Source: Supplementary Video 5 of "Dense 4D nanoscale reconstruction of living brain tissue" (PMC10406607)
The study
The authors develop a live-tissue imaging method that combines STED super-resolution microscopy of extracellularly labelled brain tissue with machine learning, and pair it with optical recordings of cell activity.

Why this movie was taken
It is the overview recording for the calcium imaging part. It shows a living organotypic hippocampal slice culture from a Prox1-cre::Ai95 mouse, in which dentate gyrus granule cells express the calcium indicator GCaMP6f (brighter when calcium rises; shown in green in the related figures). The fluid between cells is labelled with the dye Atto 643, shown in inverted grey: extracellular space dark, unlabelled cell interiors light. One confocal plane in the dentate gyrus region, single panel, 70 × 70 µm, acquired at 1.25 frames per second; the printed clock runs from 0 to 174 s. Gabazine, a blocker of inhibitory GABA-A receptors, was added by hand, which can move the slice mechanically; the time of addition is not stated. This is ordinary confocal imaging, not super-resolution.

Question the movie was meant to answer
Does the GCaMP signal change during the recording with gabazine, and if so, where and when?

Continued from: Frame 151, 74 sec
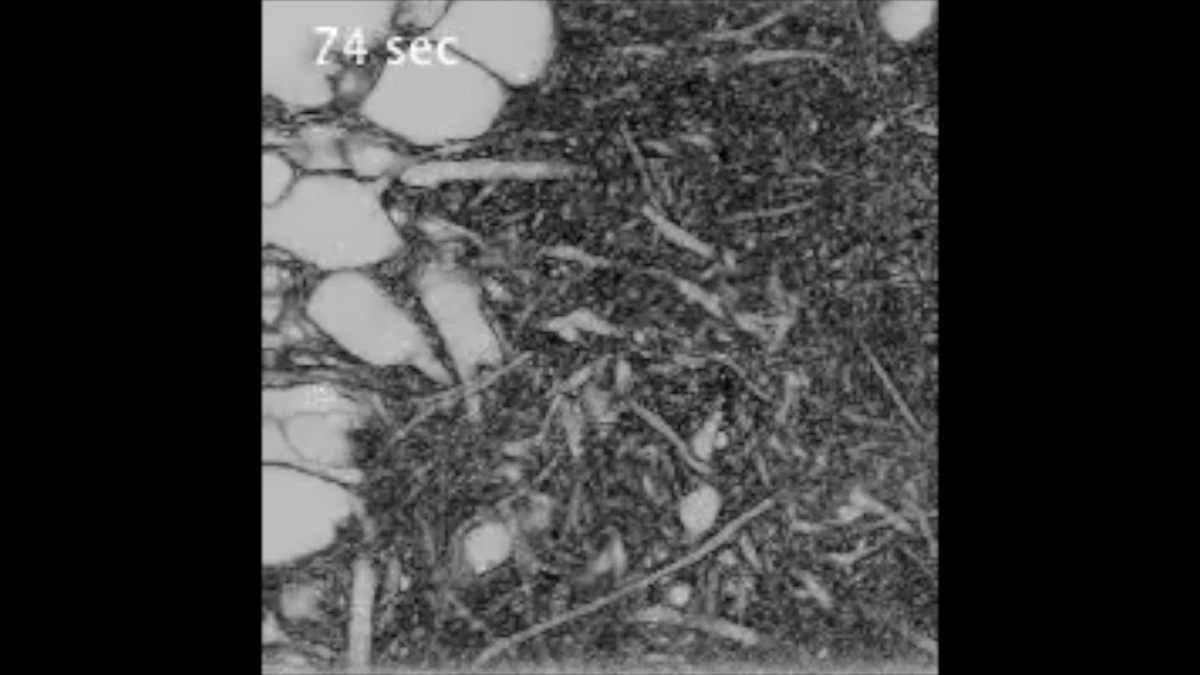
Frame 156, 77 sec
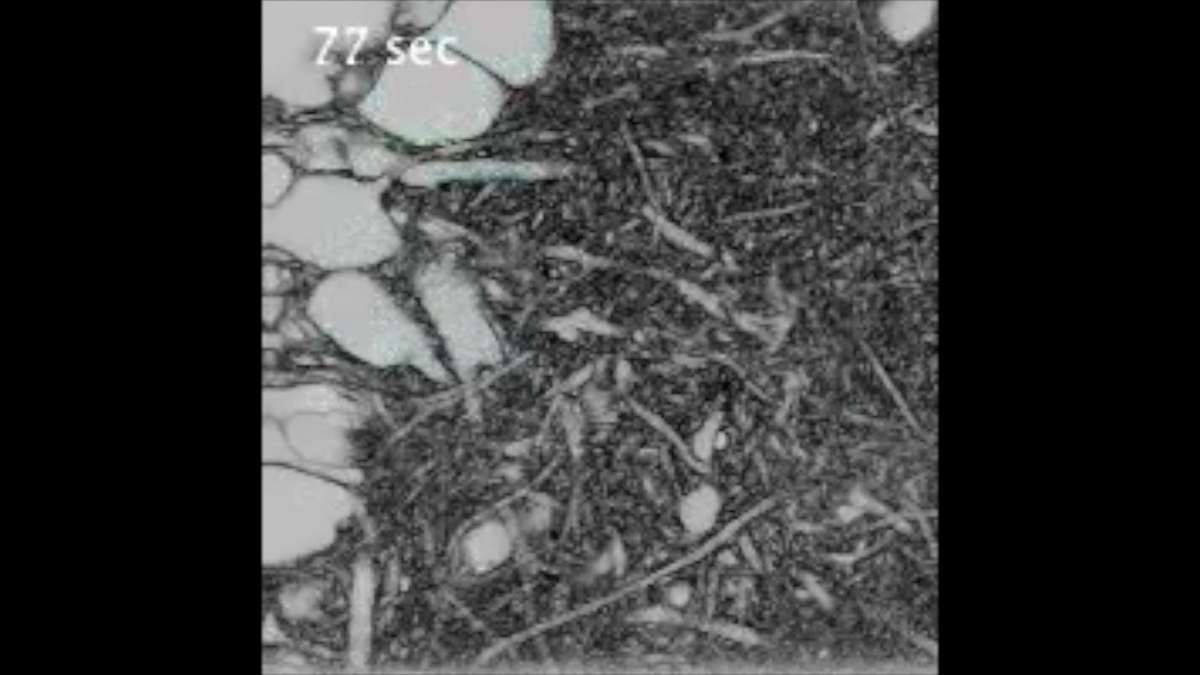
The granule cells fire a second and much larger shared burst, about 21 s after the first. At 75 s GCaMP6f rises in many somata, their thick processes and neurites across the neuropil. Several somata dark in the first burst now light up, so they carry the indicator and had been quiet or only weakly active. Other somata and rounded profiles stay dark. The lit somata show cytoplasm around a dark nucleus, as expected because GCaMP6f is largely excluded from nuclei.

Two somata at the layer's edge peak a frame later, perhaps because the scan had passed most of them before the burst began, not because they fired later. By 76 s most neurites are dark while somata fade through 77 s, probably because thin processes have more membrane per volume for clearing calcium.

Recurrence with wider recruitment fits recurrent excitation escaping GABA-A inhibition. It strengthens the link to gabazine, though this recording has no washout.

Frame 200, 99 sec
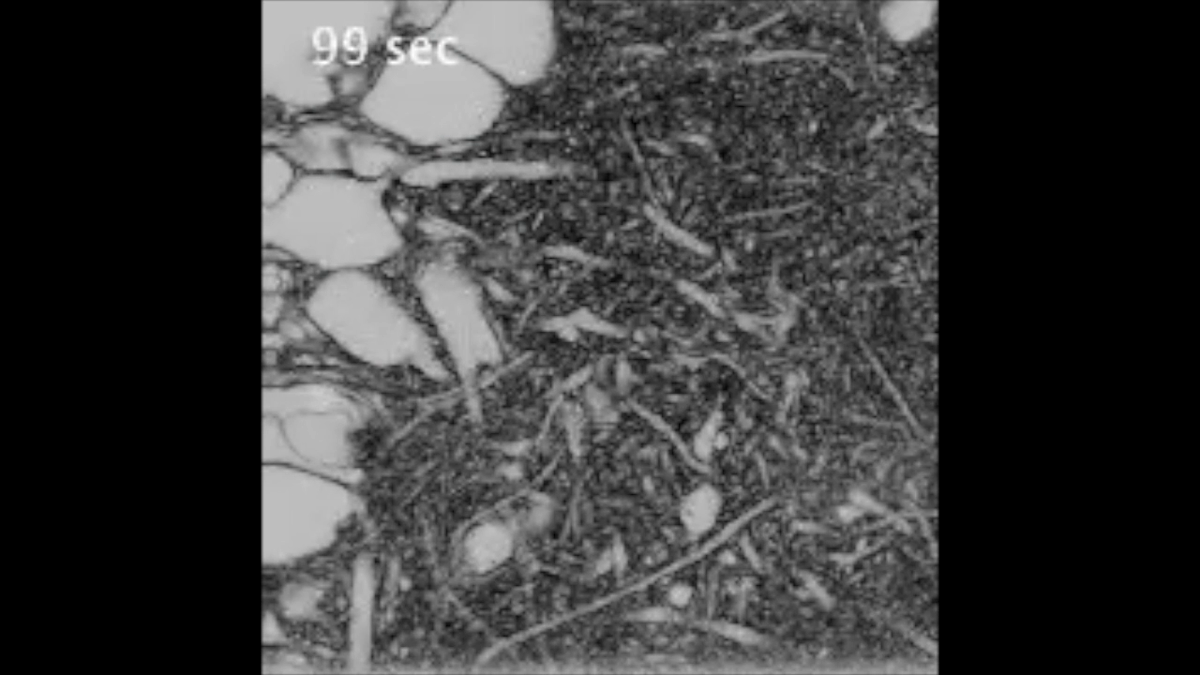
The granule cells come down from their second burst and fall silent again, with no shared burst visible through 99 s. Every soma and process that lit up is back near its pre-burst brightness by about 78 s, three seconds after onset, so calcium was cleared fast even after this stronger burst. A faint tint lingers in the somata and the thick process at the layer's edge and is lost from all of them together at 90 s. The cells' brightness does not follow it, so it is held by compression and reports no slow or uneven clearance.

The quiet has now lasted about 24 s since the burst, slightly longer than the 21 s between the first two, so a regular rhythm is not established. Gabazine is presumably still present, which again points to a refractory circuit, probably recovering from synaptic depression or afterhyperpolarisation. Somata remain dye-free and unswollen, so even the stronger burst caused no visible injury.

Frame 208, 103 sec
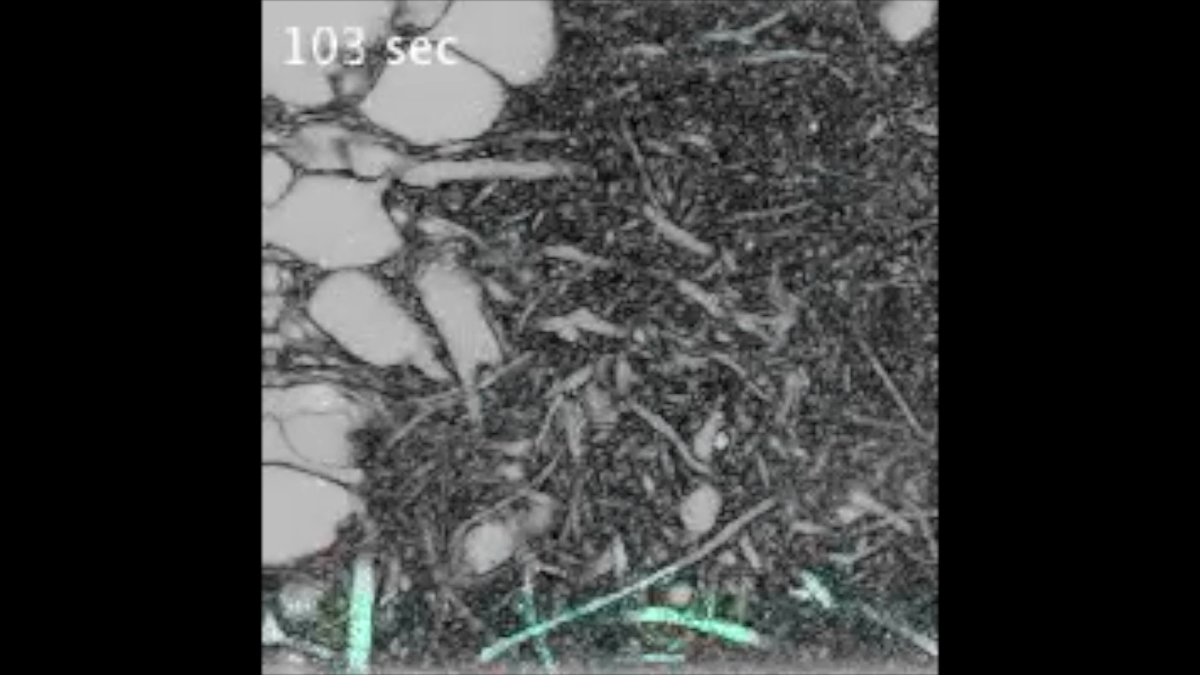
The granule cells begin a third shared burst at about 103 s, some 28 s after the second began, following quiet through 102 s. GCaMP6f rises steeply in the thick process beside the cell layer and in several neurites, all within the last-scanned part of the field. The long neurite is lit only there and fades to dark along the rest of its length, although all of it is in the plane. Unrelated processes switch on at about the same scan level, so the burst most likely began mid-scan, rather than calcium starting in one region and spreading. The dark somata were probably imaged too early to judge.

A few structures were already active before this point in the scan. A small round profile in the neuropil, one to two micrometres across, brightens clearly, and a neurite near the first-scanned edge brightens weakly. They probably received excitation early, as the neurites did before the soma in the first burst.

A third recurrence fits a network repeatedly recovering and then igniting through excitation, probably because gabazine has weakened GABA-A restraint. The intervals of about 21 and 28 s suggest irregular recovery.

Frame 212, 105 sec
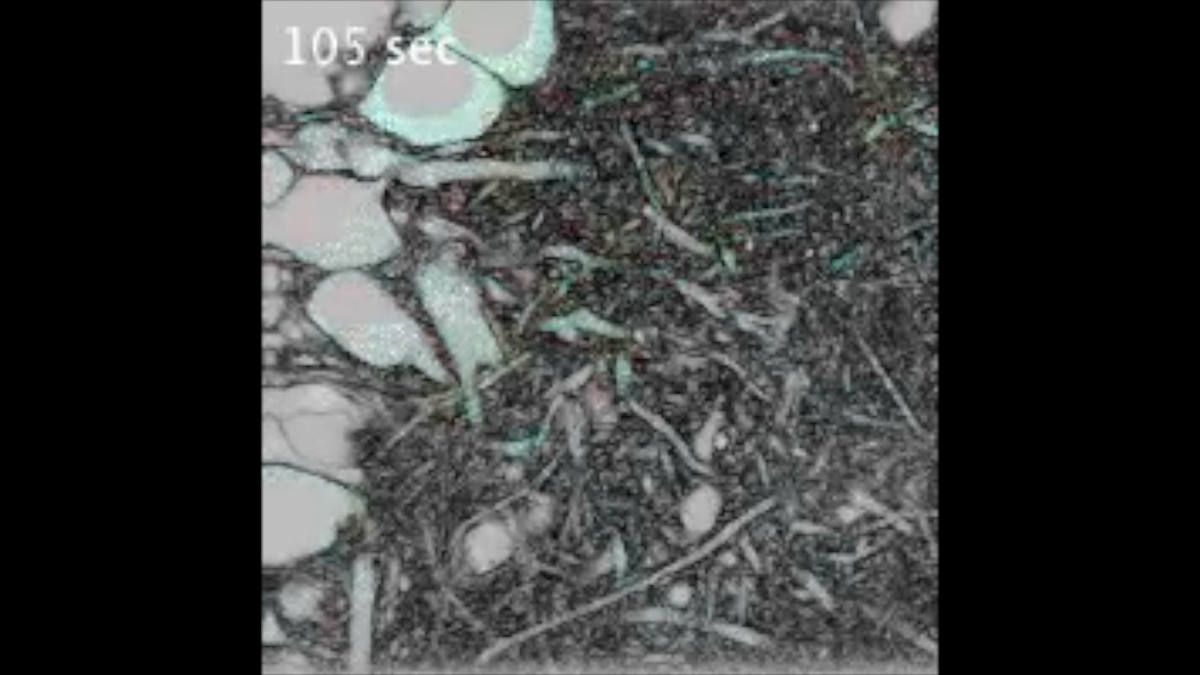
The third burst is now network-wide and already fading. At 104 s GCaMP6f is bright in the somata at the layer's edge, their thick processes and many neurites. The long neurite and thick process lit at 103 s have by then lost about 60% of their rise, although still in the plane. This supports a burst that began mid-scan: the last-scanned processes were caught near onset and had cleared much of their calcium one scan later, so firing was probably brief.

By 105 s thin neurites are almost at baseline and the horizontal thick process keeps under a tenth of its rise, while the soma just above it still has about half its signal around its dark nucleus. They lie at similar scan levels, so timing alone does not explain the difference. Compartment size is only part of it, because other somata nearby keep just a tenth to a fifth; the slow soma may have fired more spikes or hold more indicator.

Recruitment resembles the second burst, which fits recurrent excitation with GABA-A inhibition weakened. Several somata and rounded profiles stay dark while neighbours fire strongly, so they probably lack the indicator or are not granule cells, though silent ones remain possible.

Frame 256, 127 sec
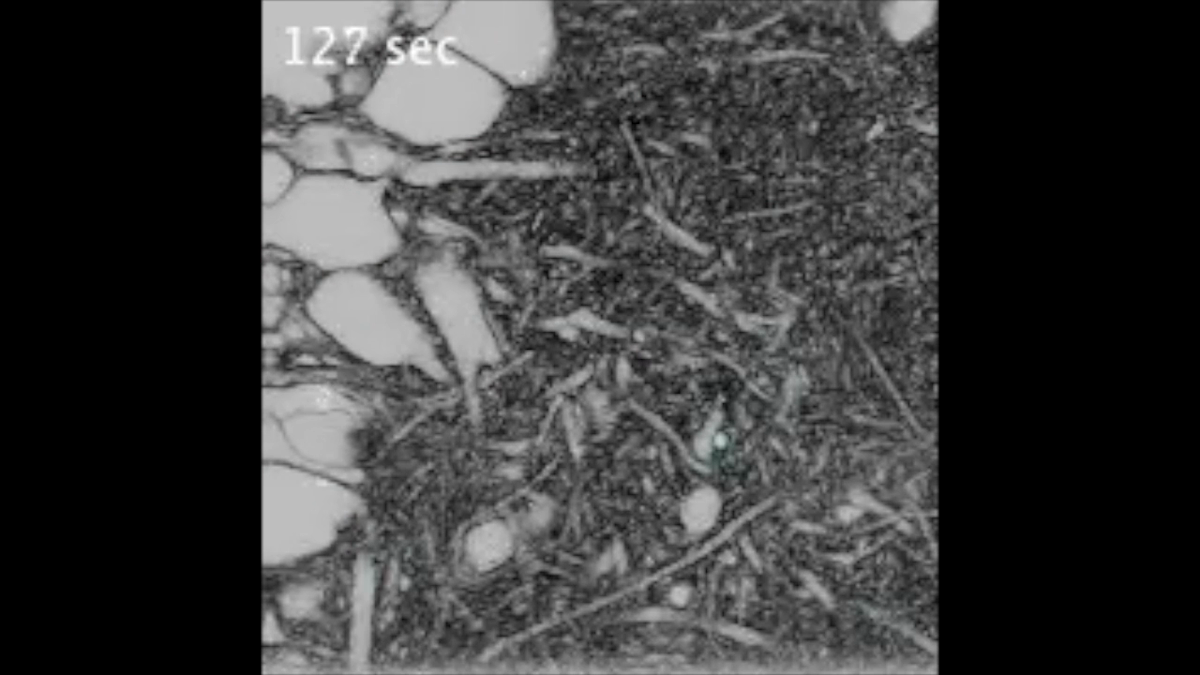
The granule cells finish their third burst and return to low calcium, and one small site in the neuropil then becomes active on its own. GCaMP6f falls sharply in the brightest somata, which are near baseline brightness by about 107 s, probably as pumps and exchangers clear calcium once spiking stops. The faint tint left behind barely changes through 119 s and is gone everywhere at 120 s while brightness stays flat; video compression explains this plateau and sudden loss, not slow clearance.

At 127 s, GCaMP6f appears in the small round profile, one to two micrometres across, that also brightened ahead of the third burst, and in the tissue touching it. The profile was already in the plane without signal, so drift is an unlikely cause. Neurites and most of the somata at similar scan levels stay dark, so this is not yet a shared burst. Local synaptic input to a dendrite, or a spike entering a mossy fibre bouton, could explain it. One frame cannot decide, nor show whether another burst is starting.

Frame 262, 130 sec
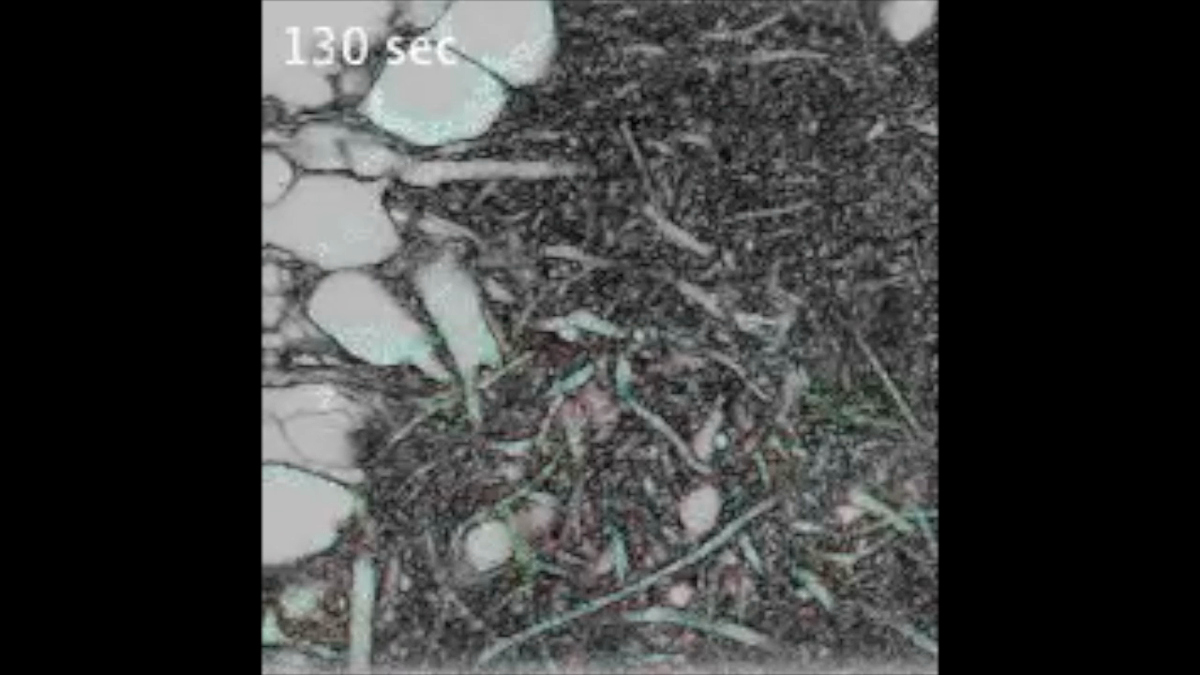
The granule cells fire a fourth shared burst at 128 s, about 25 s after the third, and are already recovering by 130 s. At 128 s, GCaMP6f lights only the later-scanned ends of two neighbouring somata, cut off at nearly the same scan level. By 129 s their cytoplasm is filled around a dark nucleus in at least one. A mid-scan onset explains this better than calcium spreading through each cell, and the matching cut-offs suggest the cells fired together well within one 0.8 s scan. Somata imaged before onset also light up at 129 s, while many neurites lit first are fading. By 130 s the horizontal thick process and the large soma just below it are both close to baseline, while the soma above keeps over a quarter of its rise. Clearance therefore differs from cell to cell, and thin neurites fade fastest; a thick process is not clearly quicker than a soma.

The small profile active at 127 s led the burst by about one scan, as it had been ahead of the third. It may share the rising excitation early; nothing shows it triggered the network. This fourth recurrence, with similar cells recruited, fits repeated recovery and re-ignition under weakened GABA-A inhibition.

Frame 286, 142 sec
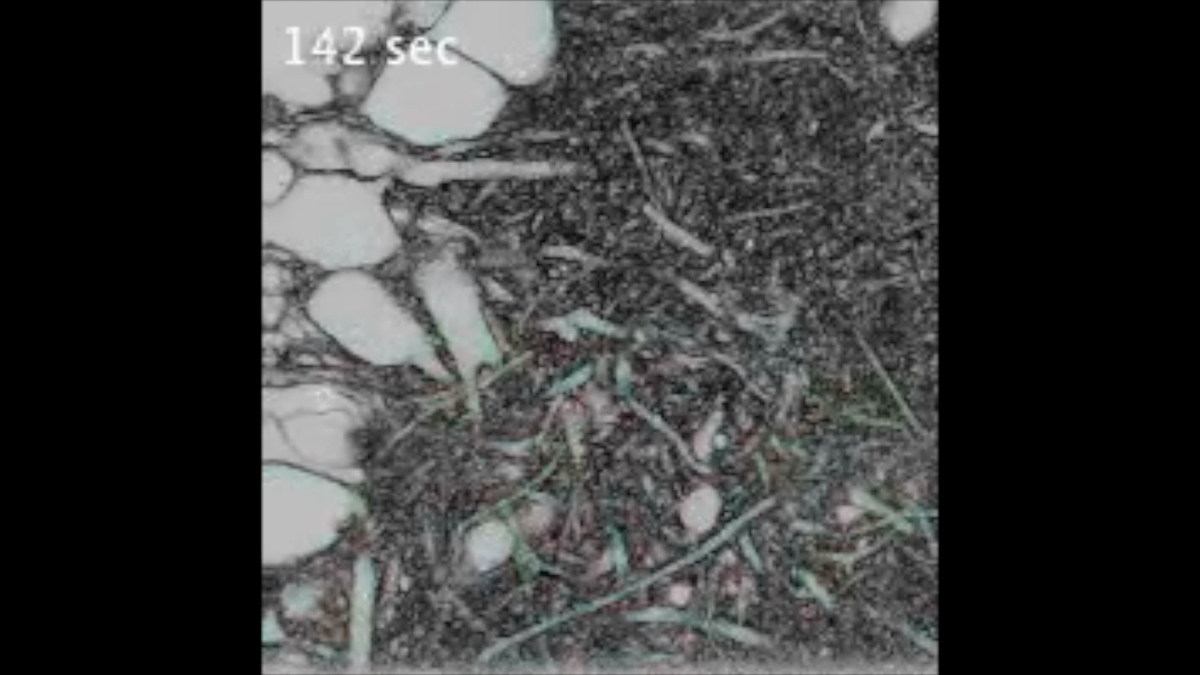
The granule cells complete recovery from the fourth burst within about three seconds of its onset, then stay quiet. In the large soma at the layer's edge, the GCaMP6f ring around the nucleus keeps over a quarter of its rise at 130 s and is near baseline brightness by 131 s. The tapered soma and its neighbour dim over the same seconds. This probably reflects calcium being pumped out and the indicator releasing it once spiking stops. The faint tint left in some neurites and soma edges barely changes through 142 s although their brightness has returned; as after earlier bursts, compression holds it, so it is not evidence for sustained calcium.

No new burst is visible in the 14 s since the last began, still well short of the earlier intervals of 21 to 28 s. This silence therefore fits a recovering network and does not suggest that disinhibition has worn off. The somata return to baseline without swelling or taking up Atto 643, so repeated bursting has caused no visible membrane damage.

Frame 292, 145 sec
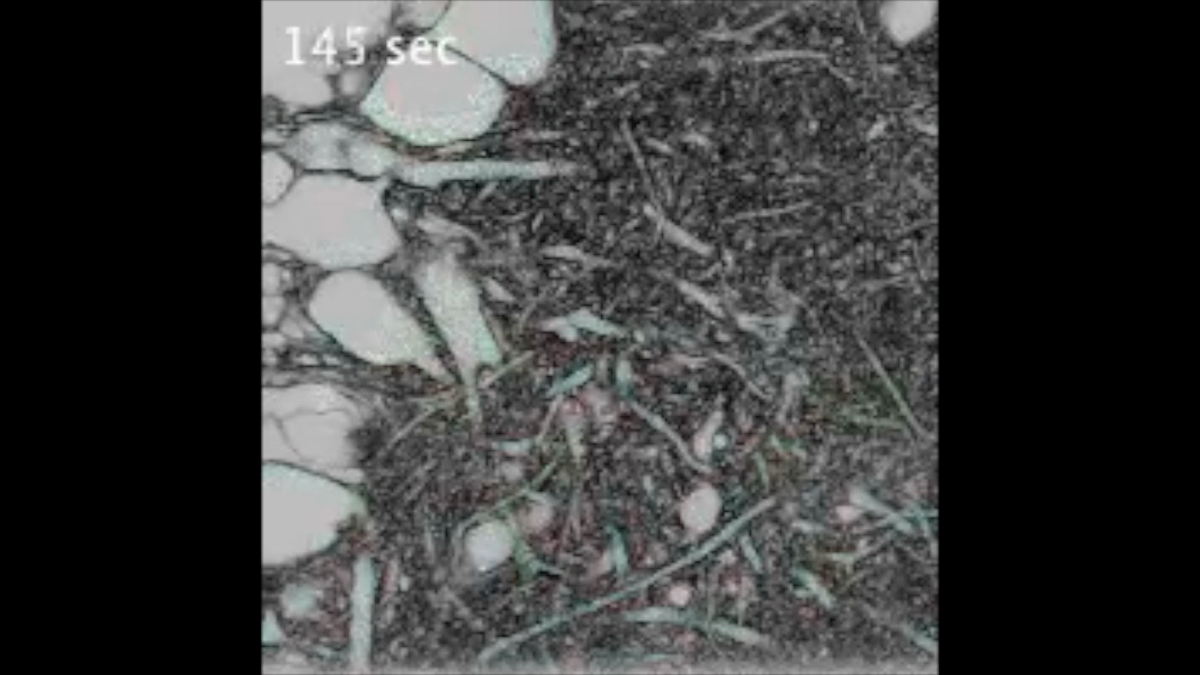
The granule cells fire a fifth shared burst at 143 s, only about 15 s after the fourth. The previous note took the 21 to 28 s intervals as a guide to recovery, but this circuit can re-ignite sooner. Recovery may be variable, or GABA-A block may still be deepening; one short interval cannot tell.

GCaMP6f jumps within one scan in somata along the layer's edge, their thick processes and neurites across the neuropil. The earliest-scanned soma is lit mainly in its later-scanned part and fills further by 144 s, so firing probably began early in that scan. Weaker signal in the last-scanned neurites may then reflect calcium already falling.

By 144 s most thin neurites have faded to near baseline, while the horizontal thick process and the soma just below it each keep about a quarter of their rise and the tapered soma about two fifths. The two earliest-scanned somata still glow around dark nuclei, dimming by 145 s. The tapered soma clears less than the soma scanned before it, perhaps because it fired more spikes or holds more indicator.

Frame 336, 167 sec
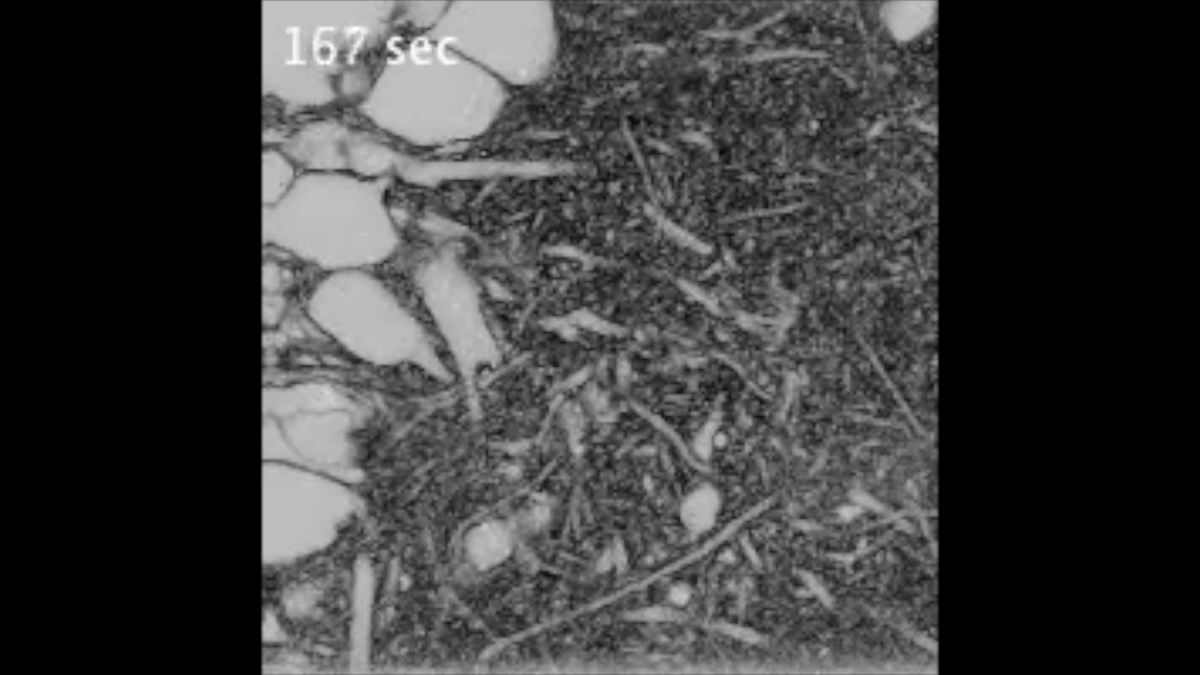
The granule cells recover from the fifth burst and then stay quiet, with no further shared burst visible through 167 s. The somata, the horizontal thick process and the neurites are all near their pre-burst brightness by about 146 s, three seconds after onset. A faint tint stays in them unchanged until 149 s and is lost everywhere at 150 s; as before, compression holds it, so it does not report a slow decay. The lit structures remain in the plane, so the loss of brightness reflects calcium returning to baseline, not lost focus.

The pause has now lasted about 24 s, longer than the 15 s before the fifth burst. That short interval therefore did not begin a steady acceleration, which weakens the idea that deepening GABA-A block was speeding the circuit up. Variable recovery, probably of synapses and potassium currents, plus chance excitation, fits better. Somata remain unswollen and exclude Atto 643, so five bursts have left no visible membrane damage.

